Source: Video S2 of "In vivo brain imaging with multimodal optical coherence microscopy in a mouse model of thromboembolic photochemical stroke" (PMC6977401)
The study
The authors combine optical coherence microscopy, a brightfield microscope and a green laser to follow blood vessels of the living mouse cortex through a glass cranial window, before, during and after a focal photochemical stroke.

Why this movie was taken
It is the brightfield record of the brain surface during stroke induction. An anaesthetised male C57BL mouse (6 to 10 weeks old) received the photoactive dye Bengal Rose intraperitoneally; about 5 min later a 520 nm laser, beam about 120 µm wide, was focused on a bifurcation of a middle cerebral artery branch for 20 min. Single panel, ordinary colour video, no fluorescent marker. Recorded at 30 frames per second and shown at 20× actual speed (printed in the frame). No clock or scale bar; the window opening in the skull is 4 mm across. The animal's number is not stated, nor whether the clip extends beyond the illumination period.

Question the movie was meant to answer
What, if anything, changes in the surface vessels during laser illumination, where, and when?

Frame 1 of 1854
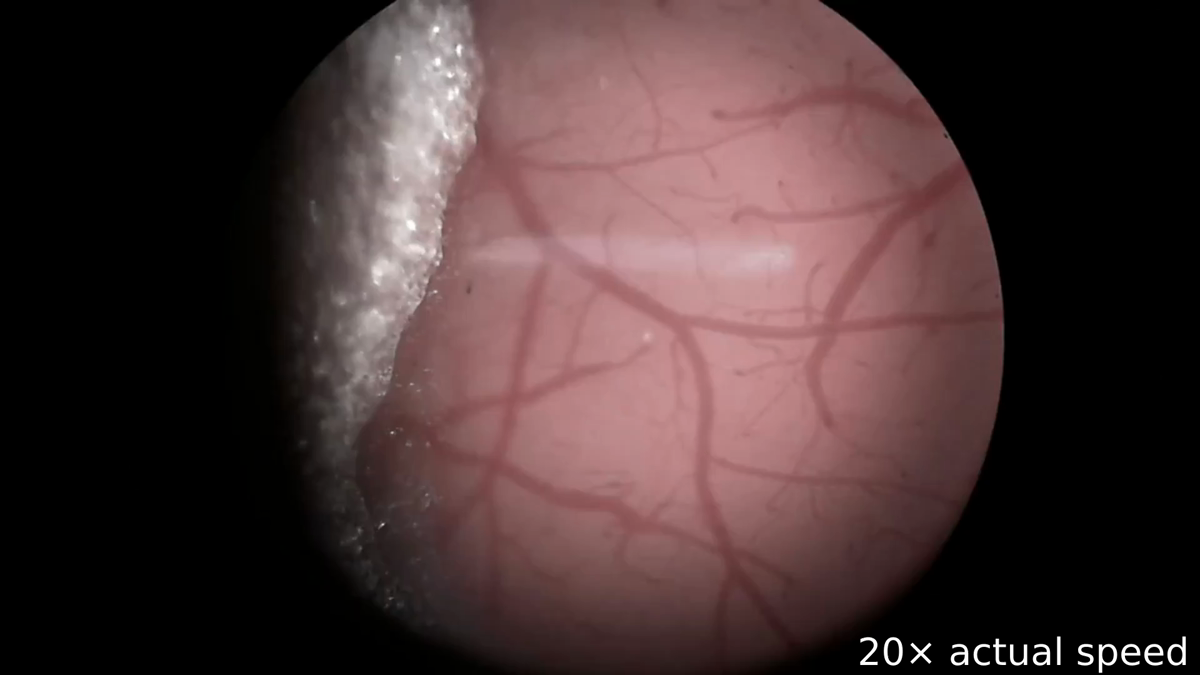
The system is the pial circulation of a living mouse cortex, seen through a cranial window by the light its haemoglobin absorbs. Branches of the middle cerebral artery spread over the surface and send penetrating arterioles into the tissue, while surface veins collect the returning blood. Smooth muscle sets arterial diameter, and healthy endothelium keeps platelets from adhering. In other studies, pial arteries also join one another through anastomoses that can reroute blood around a blocked surface branch, whereas penetrating arterioles have little such backup.

The experiment tests that endothelial barrier. Bengal Rose circulates in the plasma; green light excites it to produce singlet oxygen, which is known to injure endothelium and trigger platelet aggregation, so clotting should begin where the beam falls.

For now the network looks intact. The long vessel entering beside the skull edge divides near the middle of the window into two daughters, probably the arterial fork of interest, although artery and vein cannot be assigned with certainty from colour alone. Its trunk and daughters are continuously filled, with no pale gap, dark plug or leaked blood, and the surrounding cortex is evenly pink. No laser spot is recognisable, so this serves as the baseline. Filled lumens show that blood is present; they do not show how fast it flows.

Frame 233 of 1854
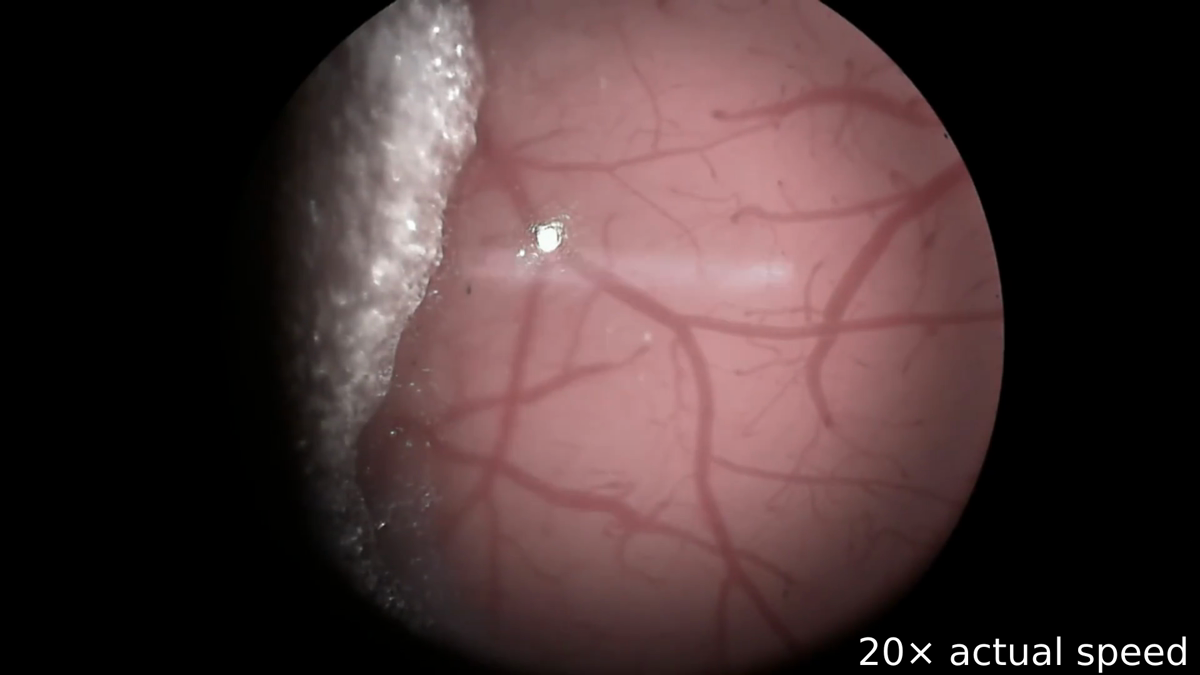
The photochemical challenge has begun: the laser now falls on the long vessel close to the skull edge, where a side vessel meets or crosses it. This corrects my earlier guess that the mid-window fork was the target; that fork lies farther along the same vessel. The spot appears within the first three seconds and holds its place, giving the wall about two and a half minutes of exposure by now.

Beneath it, excited Bengal Rose is probably generating singlet oxygen and injuring endothelium, with the first platelets perhaps adhering. None of this is visible, because glare hides the lumen; the vessel's paler look beside the spot comes from a bright streak, probably the OCM scan, that passes over vessels and tissue alike.

Beyond the glare, the vessel, its fork and both daughters remain filled, without a sustained change in calibre or a spreading pale zone in the cortex. Any early injury therefore has no clear network-wide effect yet, though a slowing of flow or partial clot could go unnoticed.

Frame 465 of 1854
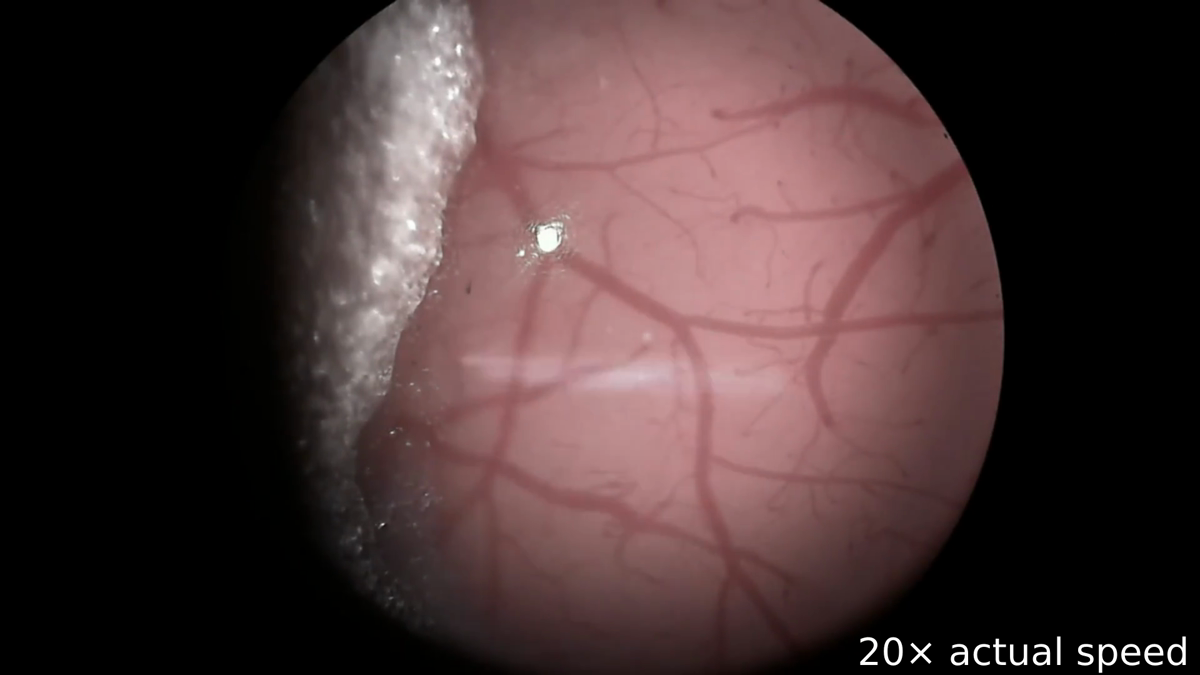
The irradiated artery still shows no visible blockage after roughly five minutes of exposure. With a clearer view, blood fills the trunk right up to both sides of the laser spot, and two vessels appear to leave it, one toward the mid-window fork and one alongside the skull edge. That fits the intended bifurcation target. Where the OCM streak has passed, the vessel beside the spot has its full colour, so the earlier pallor there was not a lasting change in the blood column.

Neither the daughters nor the neighbouring vessels narrow or widen lastingly, and the cortex does not blanch. Singlet oxygen is probably still damaging endothelium under the glare, but flowing blood may be carrying off loosely attached platelets, or a small wall clot may leave the lumen open. Even a stalled column would stay red with haemoglobin, so continued perfusion is not proven.

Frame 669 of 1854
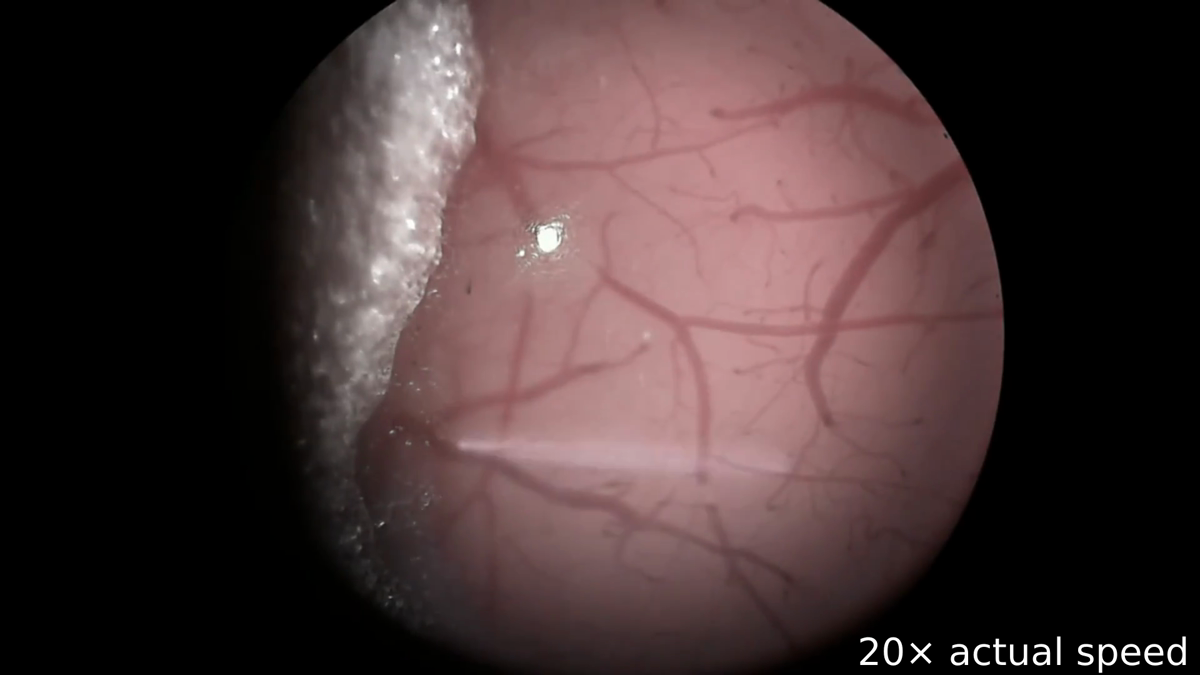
The irradiated artery now loses its visible blood column, and the cortex it feeds turns less oxygenated. The first break is far from the beam: about 5.7 minutes into the clip, a gap opens abruptly in the lower daughter where it crosses the lower vein, and refills after about 50 seconds. The trunk then thins beside the laser spot, recovers briefly and fades up to a small side branch, within about 45 seconds. The skull-edge branch starts to thin next to the spot. The OCM streak moves elsewhere, so it cannot explain these gaps.

A platelet-rich clot, pale because it excludes red cells, has probably blocked the injured fork, though constriction or emptying would look similar. Both mid-window daughters narrow slightly, well outside the beam, from falling pressure or constriction. The lower daughter breaks again, closer to the fork than before; the early gap could have been spasm or a passing embolus.

The cortex loses redness without blanching, beside the daughters first and beyond the new gap about 25 seconds later. The lower vein darkens too, while the veins above keep their colour. This marks the lower vessel as a vein draining the blocked territory and fits oxygen use outrunning supply there.

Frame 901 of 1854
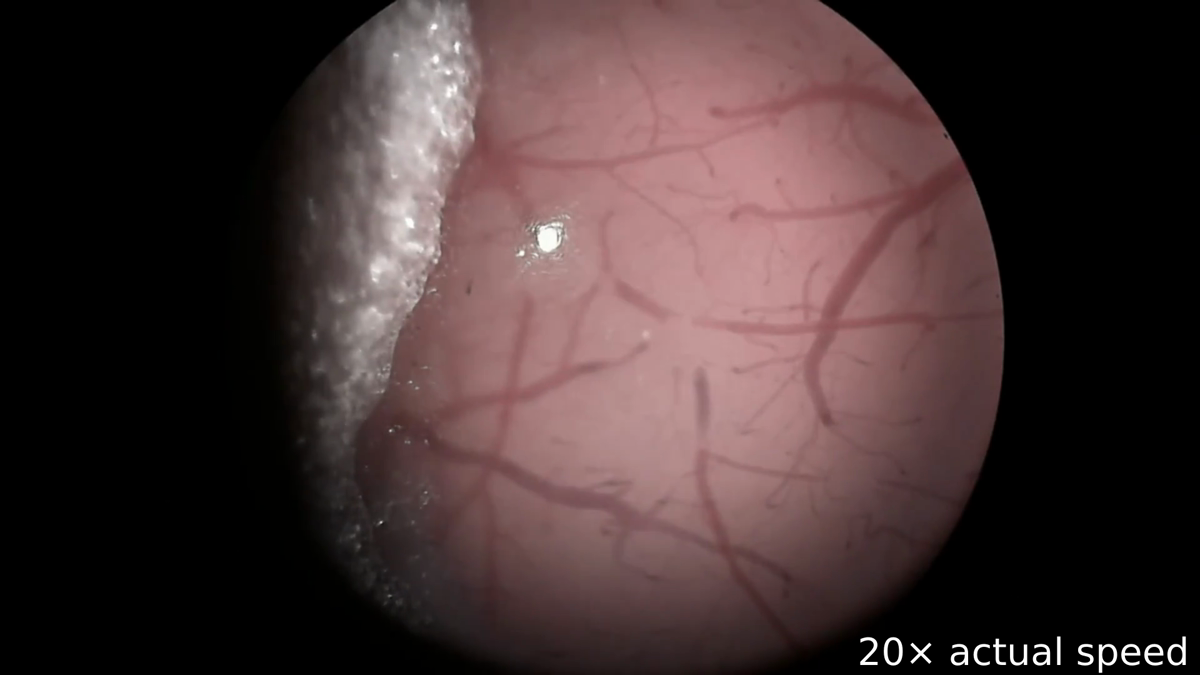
The arterial tree beyond the laser is now breaking into separate blood columns while, probably, collaterals refill its far end. The skull-edge branch fades a little more, then refills right up to the laser spot within about three seconds, so its closure was reversible; its end beside the spot later fades again more slowly.

In the lower daughter, the stretch between the fork and its small side branch loses nearly all its blood within about three to five seconds, just as the previously broken stretch beyond refills and turns redder. About a minute later blood jumps back past the side branch, again within about three seconds, and stops blindly short of the fork, where it darkens. That direction suggests retrograde supply through an anastomosis, and the darkening suggests slow, deoxygenated blood.

The fork itself then empties, isolating a short piece of trunk, while the other daughter stays red on its far side. Because the lower gap shifts toward the fork, the fixed embolus I suggested there now seems less likely. Such abrupt jumps look more like shifting pressure between a blocked artery and its collaterals, or sudden collapse of a constricted stretch, than a slowly travelling constriction. The lower vein stays dark, so the territory remains undersupplied, and the presumed veins keep their calibre.

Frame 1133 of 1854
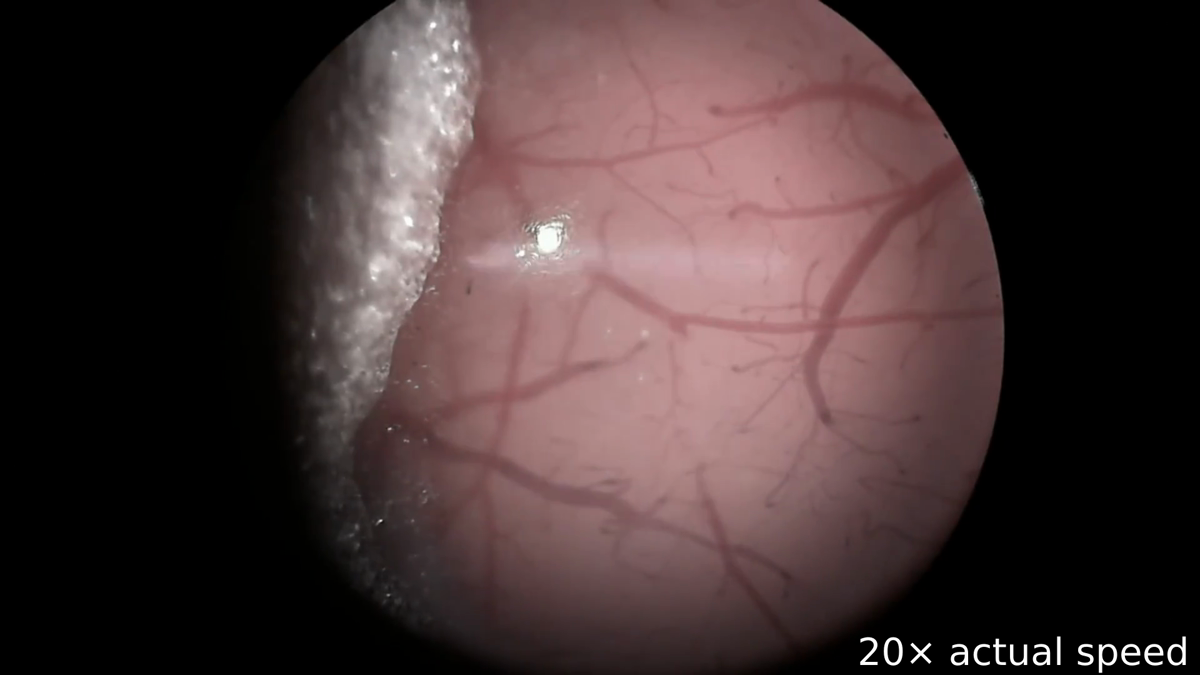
The arterial tree beyond the laser reopens, then part of it empties again, so its earlier closure was reversible and not a clot filling those segments. Over about 10 seconds the upper daughter's blood bridges the fork, the trunk piece thins, and then in under three seconds a wide red column joins the trunk beside the laser to the fork and both daughters. In the lower daughter red blood advances away from the fork, while the stretch beyond the lower vein empties. The cortex and the lower vein turn redder for about 15 to 20 seconds, so oxygenated blood briefly reached the tissue. It could have broken through a loosened clot or come across from the upper daughter; glare hides the lesion, and the trunk soon ends just short of it again.

The lower daughter then closes from its far end toward the fork over about 100 seconds, at roughly 1 mm/min. Its blood column shortens to a stub, its side branch darkens as if stagnant, and the distal stretch refills behind the gap. This gradual front favours travelling constriction over a lodged embolus. Spreading depolarisation could drive it, although the other daughter stays filled, so a signal conducted along the wall, or local collapse at low pressure, is also plausible. The presumed veins keep their calibre.

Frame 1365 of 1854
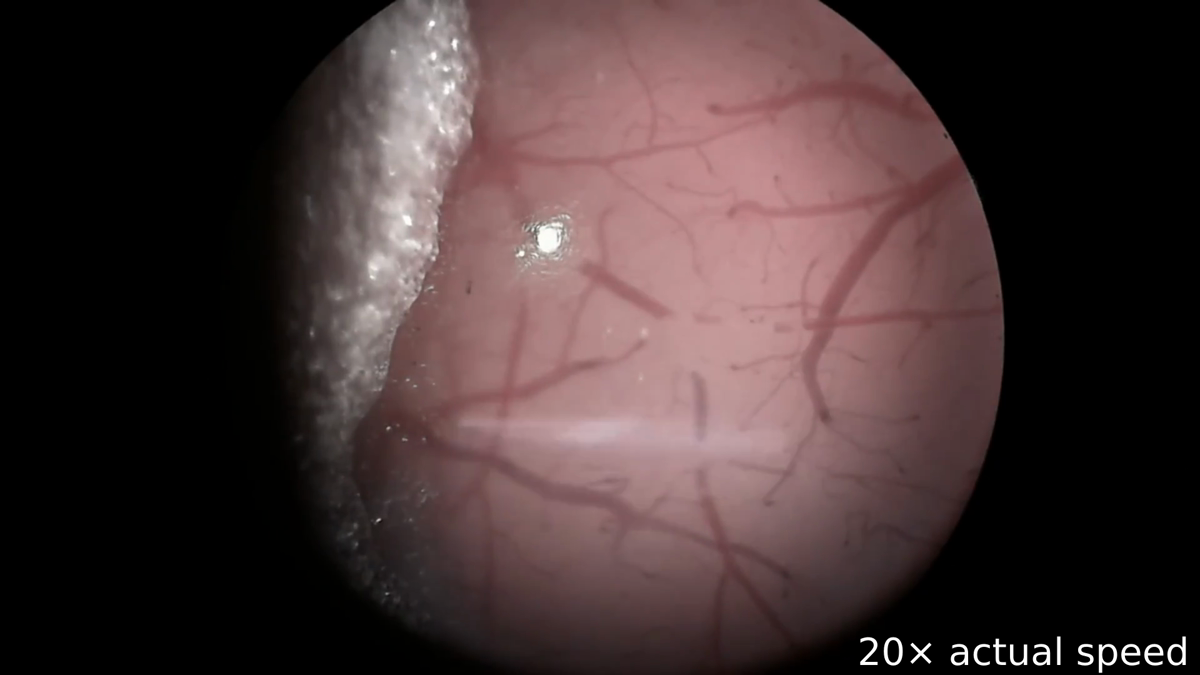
The arterial tree has closed again, and this time the upper daughter goes too. The fork empties within about 25 seconds, then the gap spreads outward along the upper daughter until, within about another minute, only fragments of blood remain short of the crossing vein. This follows the lower daughter's closure toward the fork, as if one constriction travelled up one branch and out along the other. The upper daughter's earlier sparing therefore no longer counts against a spreading wave. Its pace, roughly under 1 mm/min, seems slow for spreading depolarisation (2–5 mm/min in other work), so conducted spasm or pressure-driven collapse remains possible.

Beyond the gap, blood creeps back up the lower daughter, but a piece pinches off as a dark column, probably trapped and deoxygenated, while redder blood persists distally, consistent with collateral supply. The short trunk piece stays filled between lesion and fork, probably stagnant. The pattern then barely changes for over a minute, and the presumed veins keep their calibre.

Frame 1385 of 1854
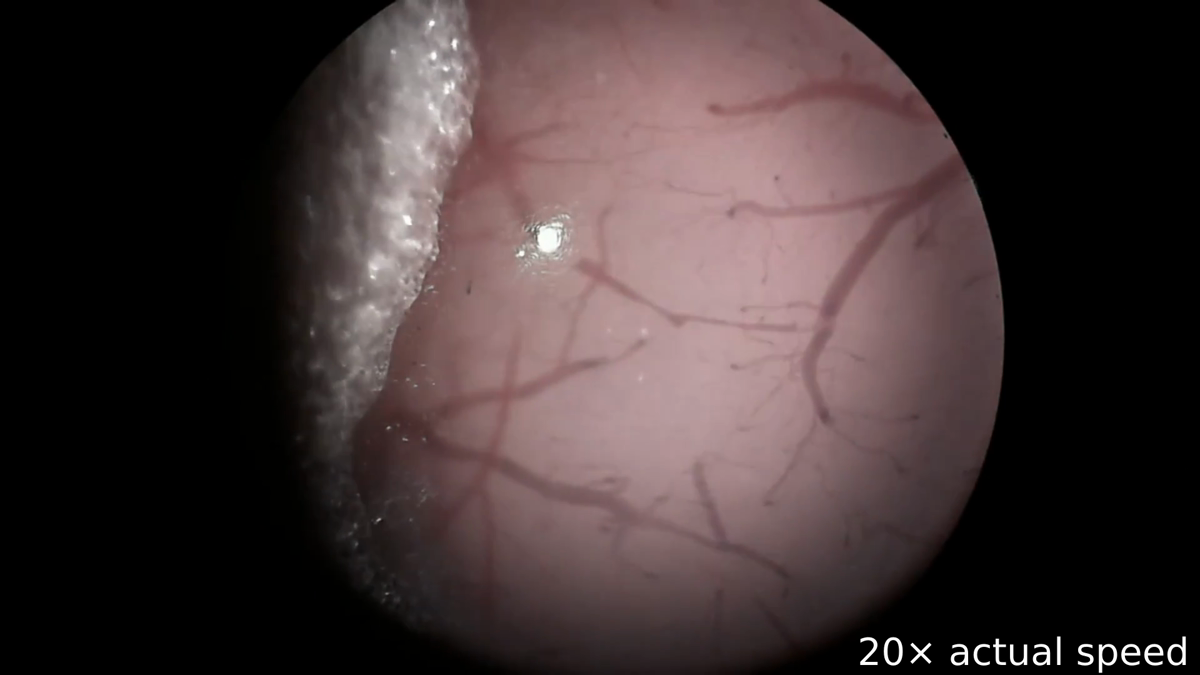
The presumed arterial tree now collapses across almost the whole window, within about 13 seconds. The cortex pales from the far, lower part of the window toward the laser and skull edge in about eight seconds, as the distal stretches of both daughters fade; then the artery above the lesion, which appears to leave the same parent stem upstream of the beam, thins to a thread. Arteries outside the beam are failing too, so a clot at the fork cannot account for this alone.

Blood also moves: the dark column in the lower daughter slides away from the fork, and the trunk tapers as a thin thread extends through the fork into the upper daughter. The pieces I called trapped are therefore mobile, probably drawn distally as collateral pressure falls or squeezed by wall constriction.

Spreading depolarisation with severe vasoconstriction is a candidate, but the pallor crosses the cortex at well over 10 mm/min, faster than the 2–9 mm/min reported for such waves [PMC5602748], so a pressure drop or near-simultaneous constriction must also be considered. The presumed veins darken but largely keep their calibre, consistent with slower, deoxygenated outflow; the bone edge keeps its colour balance, so camera colour adjustment does not explain it.

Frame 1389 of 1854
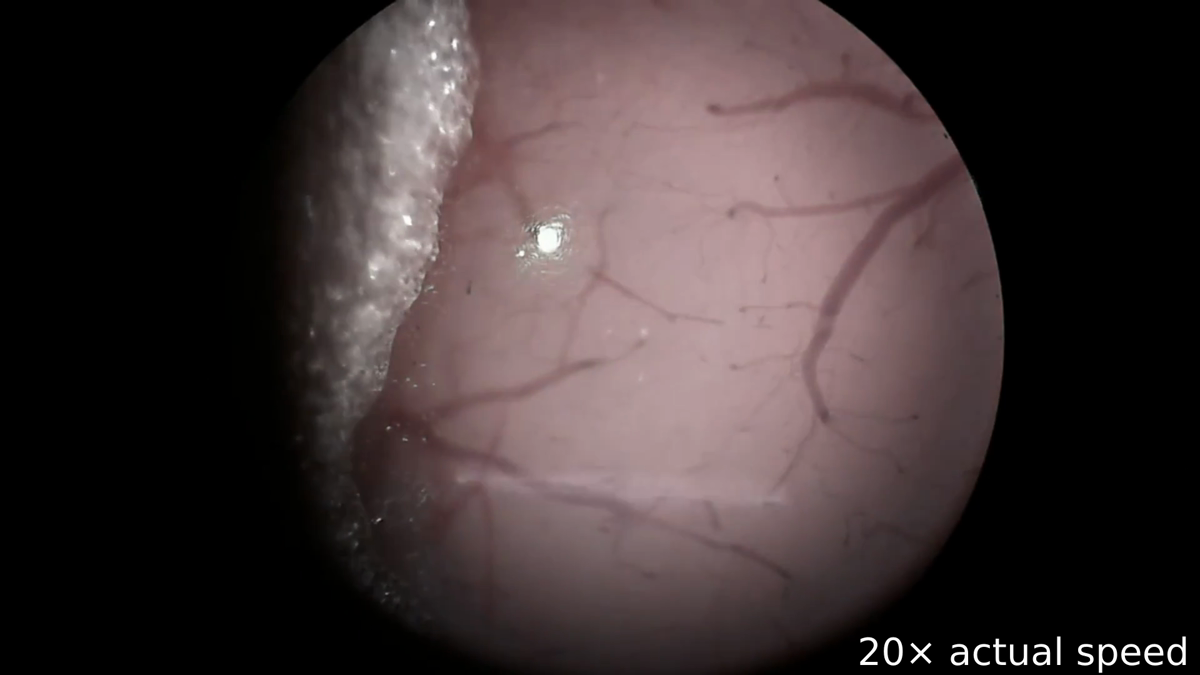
The arterial collapse deepens within about three seconds, and the last blood in the injured tree drains away. The trunk's thick stub beside the laser narrows to a thread, while the thread in the upper daughter retreats from the crossing vein toward the fork. Because this column thins and shortens at both ends, its blood is not simply sliding along; it is probably being squeezed or drained into penetrating arterioles and small branches.

The skull-edge branch of the irradiated fork now fails too, losing its blood from the lesion end down to the lower vein it crosses, and the thread-like artery above the lesion nearly vanishes. Such near-simultaneous emptying favours widespread constriction or a fall in arterial pressure over extension of the local clot. The lower daughter's column also shortens, though the OCM streak hides part of it.

The main presumed veins stay filled, some slightly thinner, fitting reduced inflow. The small vessel at the trunk's end also persists and reaches a vein, so the "side branch" I described there is probably a venule crossing the artery.

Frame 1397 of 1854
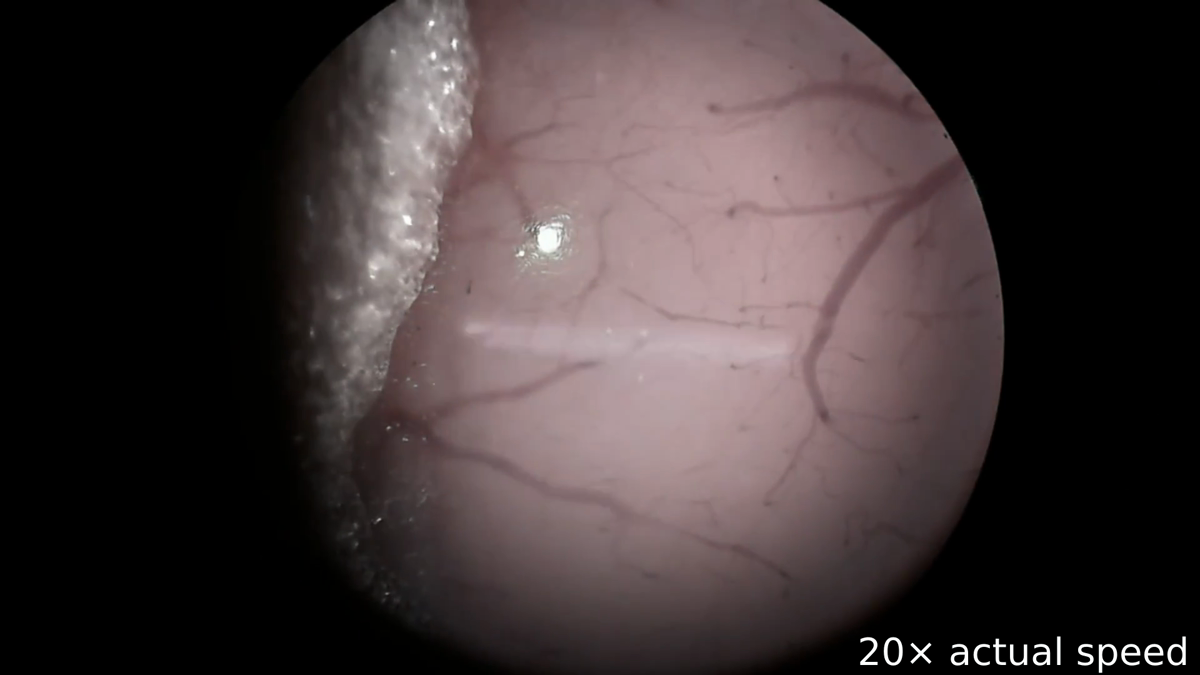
The collapse now turns uneven: within about five seconds, blood returns to fine arterial branches above the lesion while the skull-edge branch below it finishes emptying, its gap having spread away from the lesion. The reopened branches run from the skull edge, and one descends toward the upper daughter. They are still thin, so this is probably early refilling through partly constricted vessels. Opposite changes in different territories make a uniform fall in arterial pressure less convincing and favour constriction that differs in place and timing, though recovering pressure could reopen some vessels first.

In the upper daughter, the blood thread advances toward the crossing vein, then its near end detaches from the fork. Its retreat has thus reversed into outward sliding, so this blood is mobile, probably squeezed or drawn distally without resupply from the trunk. The lower daughter's last dark remnant shrinks before the OCM streak covers it. The presumed veins and the crossing venule remain filled, but the lower vein is narrower by about a third, as if little blood now drains from that territory.

